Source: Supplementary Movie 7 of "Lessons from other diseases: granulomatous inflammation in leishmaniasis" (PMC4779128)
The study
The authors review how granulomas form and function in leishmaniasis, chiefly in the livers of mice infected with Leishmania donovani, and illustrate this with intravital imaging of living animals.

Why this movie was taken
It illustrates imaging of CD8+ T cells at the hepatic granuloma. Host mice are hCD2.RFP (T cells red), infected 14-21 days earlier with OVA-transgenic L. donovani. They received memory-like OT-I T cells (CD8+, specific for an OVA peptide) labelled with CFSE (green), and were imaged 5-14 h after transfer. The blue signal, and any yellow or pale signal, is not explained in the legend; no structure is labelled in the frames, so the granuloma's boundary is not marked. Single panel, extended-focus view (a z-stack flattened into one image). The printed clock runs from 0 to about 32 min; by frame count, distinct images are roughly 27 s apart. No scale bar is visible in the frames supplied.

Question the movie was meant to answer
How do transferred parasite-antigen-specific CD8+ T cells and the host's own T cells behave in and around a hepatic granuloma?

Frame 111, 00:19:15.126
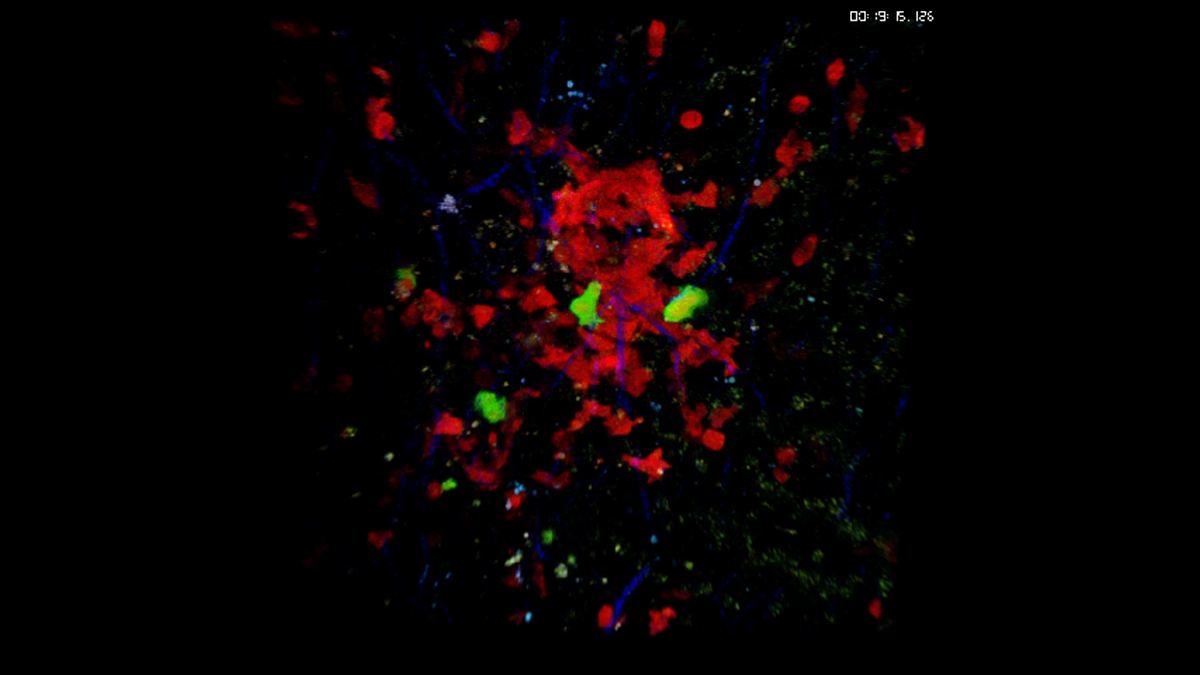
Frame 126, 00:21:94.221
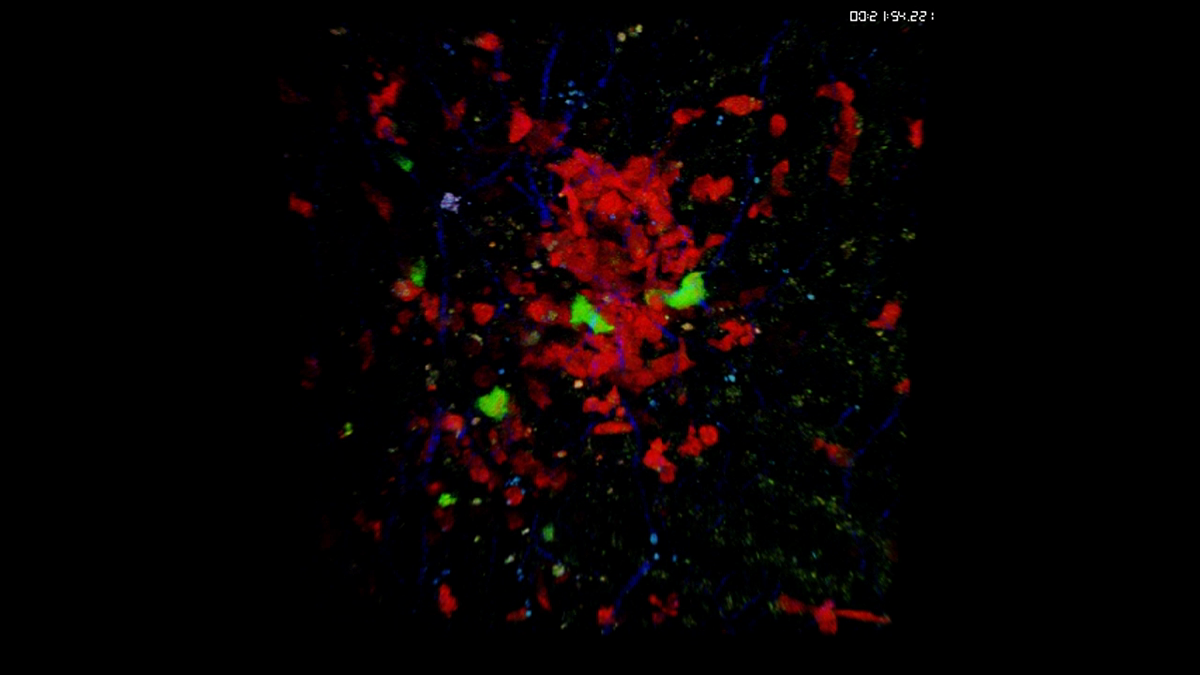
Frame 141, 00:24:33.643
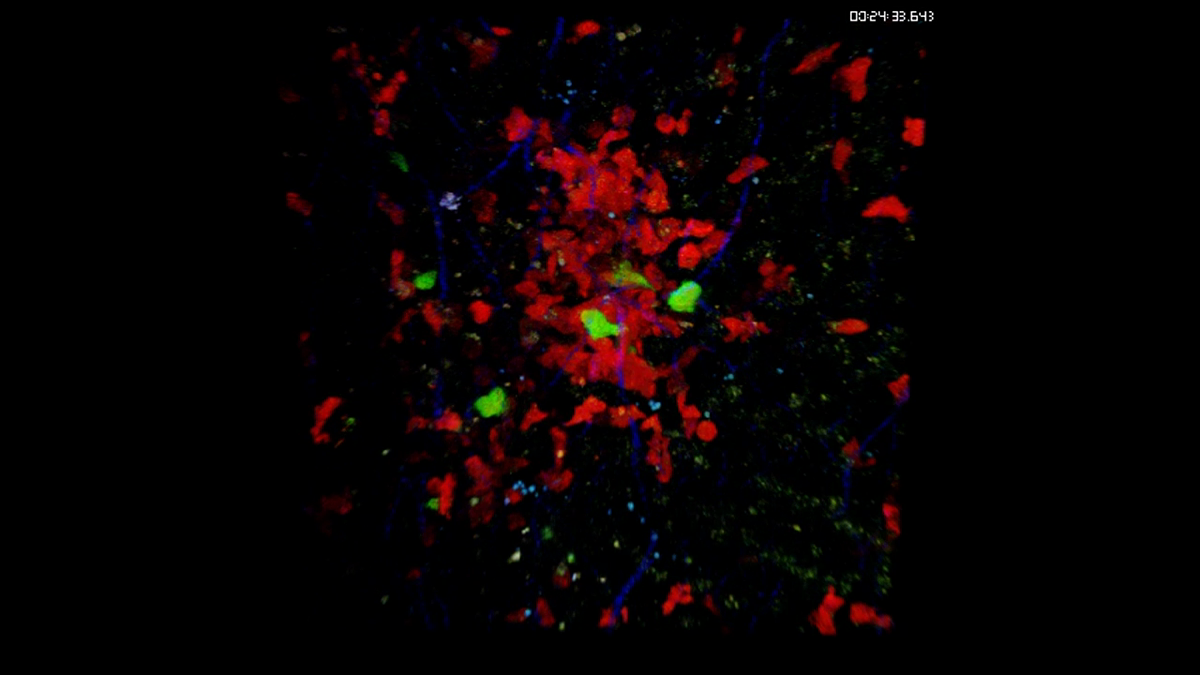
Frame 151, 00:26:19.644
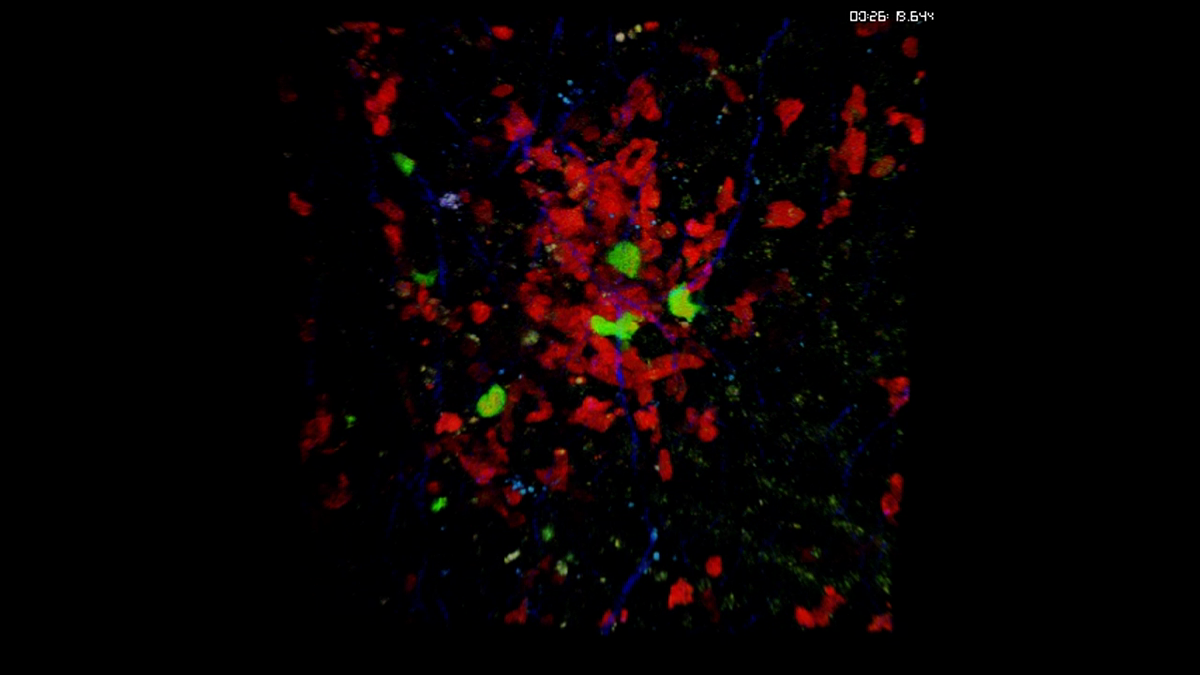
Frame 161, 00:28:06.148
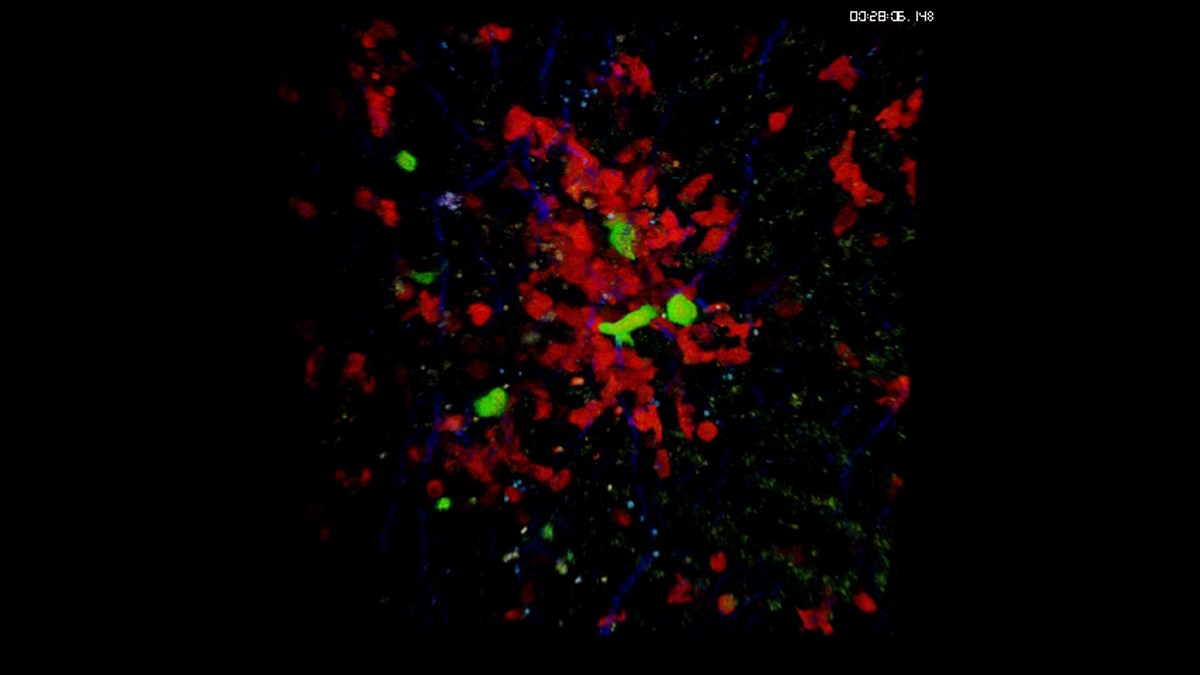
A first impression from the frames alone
The second OT-I cell ends close to where host T cells had earlier ringed a dark gap. Seen: around 18-20.5 min the upper cluster's RFP signal forms a ring around dark gaps. The ring fills by about 22 min. The second OT-I cell then moves inward (about 22.5-31 min) and slows within about a cell width of the former gap, judged by eye against the nearly fixed lavender landmark. Inference: the ring may have marked an unlabelled infected macrophage that host cells and then an OT-I cell visited in turn. The ring's short life need not mean nothing was there. Coincidence is quite possible, because gaps are common in the cluster and depth is flattened.

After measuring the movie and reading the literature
Killer T cell stops near a recurring gap
In one living mouse liver, a transferred parasite-specific T cell came to rest near a spot in an immune cell cluster that the mouse's own T cells left empty and refilled four times, but the stop was no closer to gaps than chance allows.

A Leishmania granuloma in mouse liver is a crowd of T cells packed around infected macrophages. Here host T cells are red, transferred parasite-specific CD8 cells are green, and macrophages are invisible. The first reader saw red cells ring a dark hole, and a green cell later stop near it, and asked whether the hole was a hidden infected macrophage. The labels and depth needed to answer that are missing. The tests that could be run came out against a link.

The ring is real. After removing duplicate frames and drift, red at the site falls to 7-57 in frames 107-127 while the surrounding annulus stays at 103-120, and it refills in about a minute. Whole-field brightness barely changes, so focus alone does not explain it. A stationary speck on the rim confirms that the site is aligned.

Two parts of the story change. The hole is not a single event: the same site opened four times, something only 2.8% of sampled interior points do. A lower void is stronger in earlier periods. And the green cell does not fill the hole. It covers at most 58% of a 12-pixel disc there, then 20-29%, resting beside dark space. Its slowing is modest: about two minutes of 1.4-3.2-pixel steps, like an earlier pause, then a last step of 8.1 pixels.

The cell ends 17 pixels from the gap centre. For this gap, chosen after looking, 9% of upper-cluster positions are as close. Counting large gaps gives 12-14%, and all gaps 30%, no better than most earlier periods. Five other stops or pauses by green cells show no consistent nearness to earlier gaps. At all 13 late time points tested, the space around this cell was no darker than around random positions. This is one cell in one granuloma.

A hidden macrophage is not excluded. The nearest paper I opened, PMC2837408, showed that these CD8 cells hold longer contacts with parasite-laden Kupffer cells when antigen is present. But that cause is untested here: 68-113 specks like the rim speck fill the field, and the site refills completely with red.

The source review shows this granuloma as one unmarked snapshot (Fig. 1g) and discusses CD8 contacts in general. The three other movies opened have no labelled T cells. I judge coincidence in a churning crowd most likely (75%). What remains is a reopening gap in one granuloma, worth checking only with labelled macrophages and the original z-stacks.

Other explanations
1. Unlabelled macrophage (infected or not) circled by host T cells and then contacted by the OT-I cell: about 15%. For: clearing recurs at one place; OT-I cells make longer contacts with infected Kupffer cells when antigen is present (PMC2837408); the cell stops beside, not inside, the gap; a stationary speck on the rim lies against the cell late in the film. Against: no macrophage or parasite label; 68-113 similar specks in the field; red refills the site fully, which a solid cell spanning the stack would not allow, though T cells above or below could hide it; slow phase only about 2 min; negative tests in a check.

2. Depth or focus sampling as sole cause: about 5%. Against: global red stays 17.3-19.6 and the annulus stays at 103-120 while the centre falls and recovers. Depth overlap probably contributes to the filling.

3. A sinusoid or collagen-bounded space: about 5%. Blue fibres, probably collagen by second harmonic, cross the region; not testable here.

4. Registration error or repeated frames: excluded as the cause of the ring.

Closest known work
PMC2837408 (opened; passages read) is the nearest. Same: CFSE OT-I cells enter granulomas of T-cell reporter mice, slow when OVA is present, and contact amastigote-laden Kupffer cells longer. Differs: macrophages or parasites were labelled; the passages read do not follow host T-cell gaps over time or relate OT-I stops to them. What is left as new is only a description of one reopening gap in one granuloma.

PMC6764016 (not opened; abstract opening): CD8 T cells cluster round malaria-infected hepatocytes, driven by antigen-specific cells; different parasite and target.

PMC9580869 (not opened; abstract opening): attraction of liver CD8 T cells to infected hepatocytes is limited to a minority and hard to detect.

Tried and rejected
Small-gap distance test: no enrichment over chance or other epochs. Large-ring test: 12-14% in the ring period, but as near or nearer in earlier windows. Other OT-I stops: no consistent nearness to earlier gaps. Shape-preserving shell test: cell 2 is not beside more dark space than random placements, 13 of 13 time points. Regular 7-minute opening cycle: autocorrelation 0.35 at 17 time points, picked after seeing it, so not claimed. OT-I filling the gap: rejected. Macrophage movies as controls: no labelled T cells. Rim speck as a macrophage marker: missed at 12 of 73 time points and too many similar specks.

